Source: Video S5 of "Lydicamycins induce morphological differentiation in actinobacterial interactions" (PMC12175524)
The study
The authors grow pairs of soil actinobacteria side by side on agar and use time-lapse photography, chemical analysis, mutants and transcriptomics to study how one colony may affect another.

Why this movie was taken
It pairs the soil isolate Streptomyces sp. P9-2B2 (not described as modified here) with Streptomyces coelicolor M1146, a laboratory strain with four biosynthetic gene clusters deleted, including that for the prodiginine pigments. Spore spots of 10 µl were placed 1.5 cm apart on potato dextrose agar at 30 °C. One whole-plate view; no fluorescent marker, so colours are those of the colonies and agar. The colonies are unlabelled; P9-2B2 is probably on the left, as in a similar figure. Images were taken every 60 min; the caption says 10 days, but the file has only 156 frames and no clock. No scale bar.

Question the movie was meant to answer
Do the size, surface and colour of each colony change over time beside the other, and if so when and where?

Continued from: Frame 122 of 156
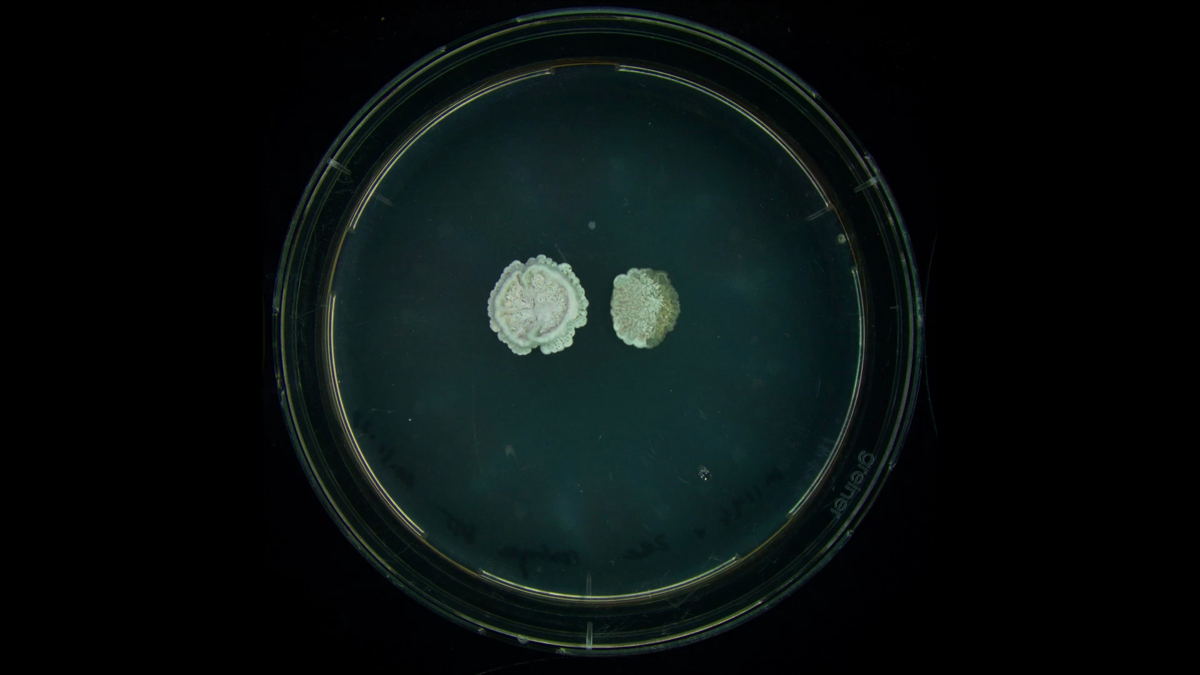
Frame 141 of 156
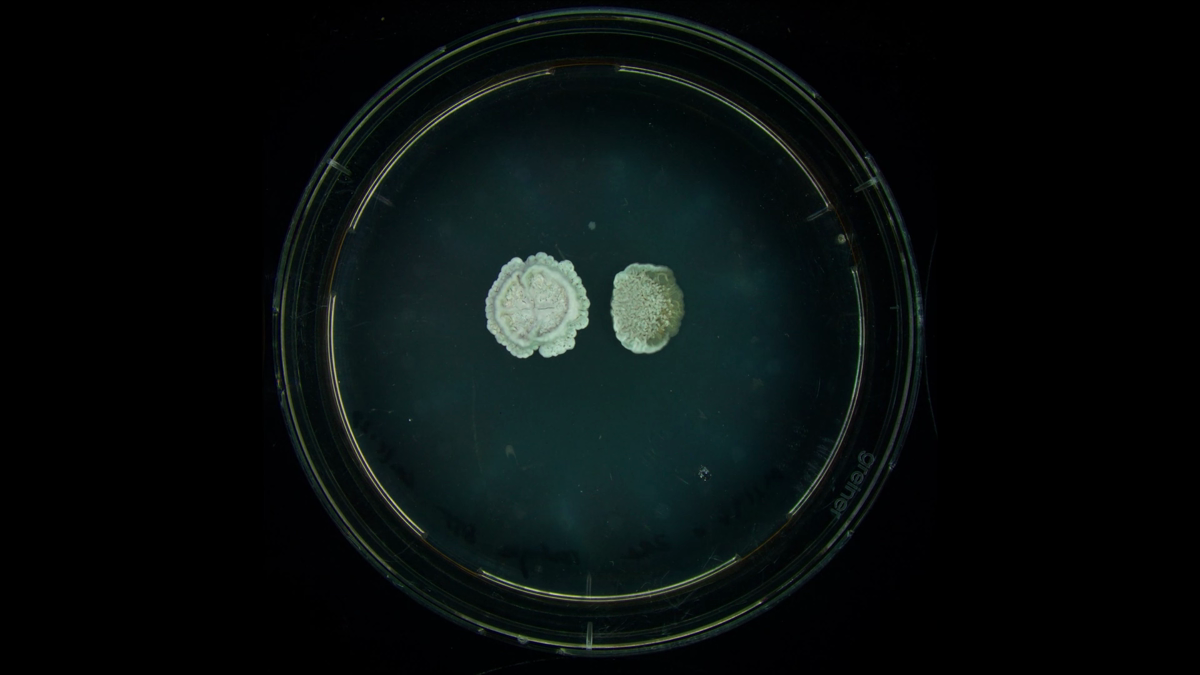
The presumed M1146 continues two programmes at once: mycelial expansion and an apparent wave of aerial development moving away from its neighbour. White cover, already strong on the facing rim and on part of the lower flank, extends further around the lower flank and reaches the upper flank by about frames 131-135, while the far side stays olive and thinner. Development there is therefore later, as expected where the mycelium is youngest. The upper cover is already thinning slightly by frame 141.

Its flanks and far edge still advance about 0.03-0.04 mm per hour, while the facing edge is stationary. Because the lower flank keeps expanding after whitening, aerial differentiation alone is unlikely to explain the facing arrest. Depleted shared agar or a diffusible inhibitor fits better, though neither is shown. Behind the rim, its white patches break into finer grains on a greyish-brown background, probably ageing or sporulating mycelium.

The presumed P9-2B2 creeps on at about 0.01-0.02 mm per hour, and its brownish furrows begin to fade, perhaps under renewed aerial cover or as the surface dries. A crease appears across its centre within a single frame interval, at frame 128, and then persists. Such a sudden onset suggests that the mat cracked or buckled under drying or growth stress, rather than growing into this shape. The third spot still shows no growth.

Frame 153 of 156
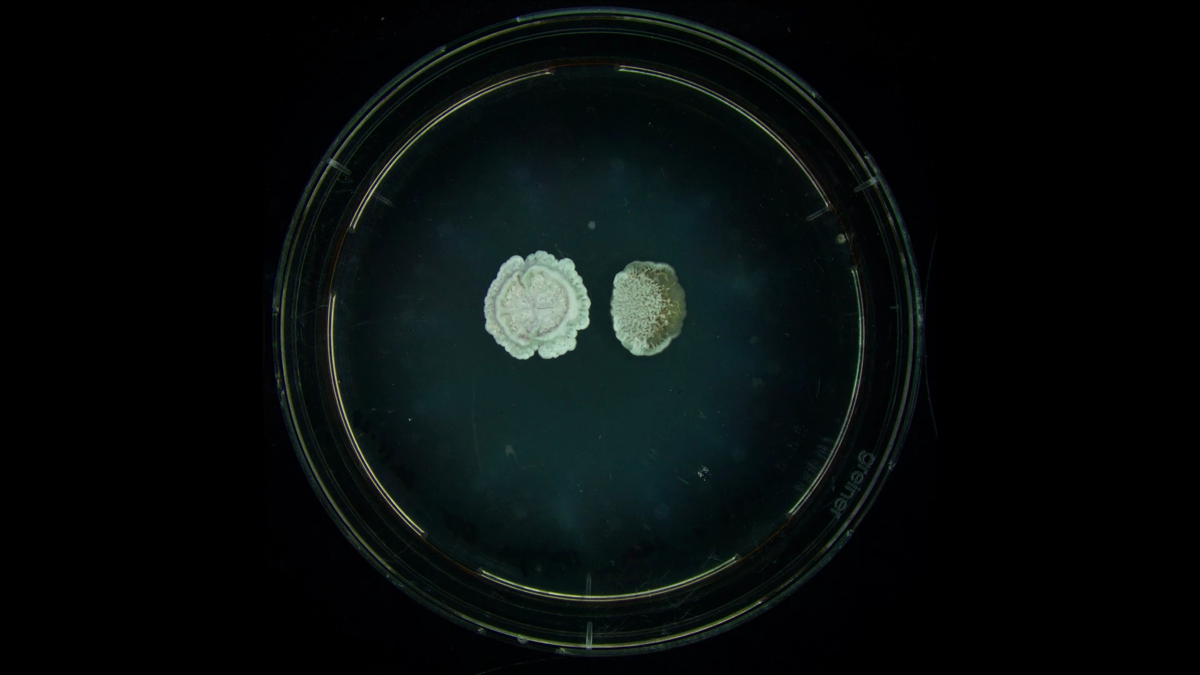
The presumed M1146 keeps growing more slowly, but its apparent wave of aerial development no longer advances simply outward. White cover laid down earlier on both flanks becomes progressively patchy, most on the upper flank, where the loss runs steadily through the interval, and less on the lower one. By frame 153 it survives there as a thin rim and radial strands over browner mycelium, while the far half turns deeper olive-brown. The facing side stays white and even brightens slightly, so dimmer lighting does not explain the loss. Aerial hyphae on the flanks may be collapsing, lysing or wetting, or pigment may be building up beneath a sparse layer. Actinorhodin, prodiginines and coelimycin are excluded by the deletions (PMC3871631). The earlier "wave" should therefore be read as partly unstable cover.

Its flanks and far edge now each advance only about 0.02 mm per hour, while the facing edge remains stationary, so the growth asymmetry persists as expansion weakens all round. Depletion or inhibition still cannot be separated.

The presumed P9-2B2 creeps on at about 0.01-0.02 mm per hour. Its crease persists and its brownish furrows fade further. The third spot still shows no growth.

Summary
Each colony first grows as branching mycelium, then probably raises aerial hyphae, while sharing nutrients and diffusible products through the agar. The first and last four frames are held stills, so the file holds about 150 images: roughly 6.2 days at the stated 60 min. If the 10-day caption is right, each step is nearer 1.6 h and hourly rates fall by about 40%. At 60 min, the presumed P9-2B2 spreads quickly by frame 20 (16 h), almost stops, whitens over frames 29–33 (25–29 h) and covers its last facing crescent by about frame 49 (45 h). It then turns greyish, probably through spore maturation, and creeps outward as a knobbed mat that creases suddenly at frame 128. The presumed M1146 stays nearly within its spot until about frame 58 (54 h), then widens, at first mostly toward its neighbour. From frames 78–80 (74–76 h), pale, rough growth begins on its facing side. By frame 122 (118 h) the facing edge has nearly stopped about 3.4 mm short of P9-2B2, while its flanks and far edge continue. Flank cover thins from about frame 138, most on the upper flank. The colonies do not touch.

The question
Yes, both colonies change in size, surface and colour. The movie answers when and where clearly, but the neighbour's role only partly. P9-2B2 spreads early (frames 1–20) and whitens (29–49), last on its facing side. In the companion movie it also spreads early and whitens around frames 29–33 when alone, so those steps are probably intrinsic. Both colonies roughen first on their facing edges (46–58). M1146 changes later and more asymmetrically: its facing side turns pale first (78–96), slows from about frame 87 and stops by about 104–122, while the far side keeps growing and becomes olive-brown. These patterns suggest an influence through the agar, but depletion, inhibition and local unevenness remain possible. There is no M1146-alone control. Strain identity is inferred, though the later colony never shows the red pigment seen in its parent M145 in a companion movie.

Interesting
1. M1146 advances mainly toward its neighbour (frames 58–87), then slows and stops on that side. Early stimulation followed by depletion or inhibition could explain this; a neighbour's desferrioxamine B causes directional growth and aerial hyphae in another soil *Streptomyces* (PMC13061897). I am confident of the reversal, less of the causes. Test: vary spacing, add iron or nutrients between colonies, and compare M1146 alone and beside itself.

2. M1146's pale growth begins facing P9-2B2, but flank cover later thins over brown mycelium (138–153). In the companion movie, M145 also whitens first on the side facing its neighbour, so the pattern may not depend on the four deleted clusters. A diffusible cue may trigger development, while collapse, wetting or another pigment may cause the browning. Confidence is moderate for the pattern, low for the causes. Test: section and image the mycelium, extract pigment, and apply P9-2B2 agar extract to one side.

3. P9-2B2's early spread (about 0.2 mm per hour at 60 min) far exceeds the roughly 6 µm per hour reported for *S. coelicolor* tips (PMC3575473), and its facing crescent whitens last. Surfactant-aided spreading and a delaying signal are possible; I am fairly sure of the speed if the interval is right, unsure of the causes. Test: surface-tension assays, and repeated plates to see whether the lagging crescent always faces M1146.

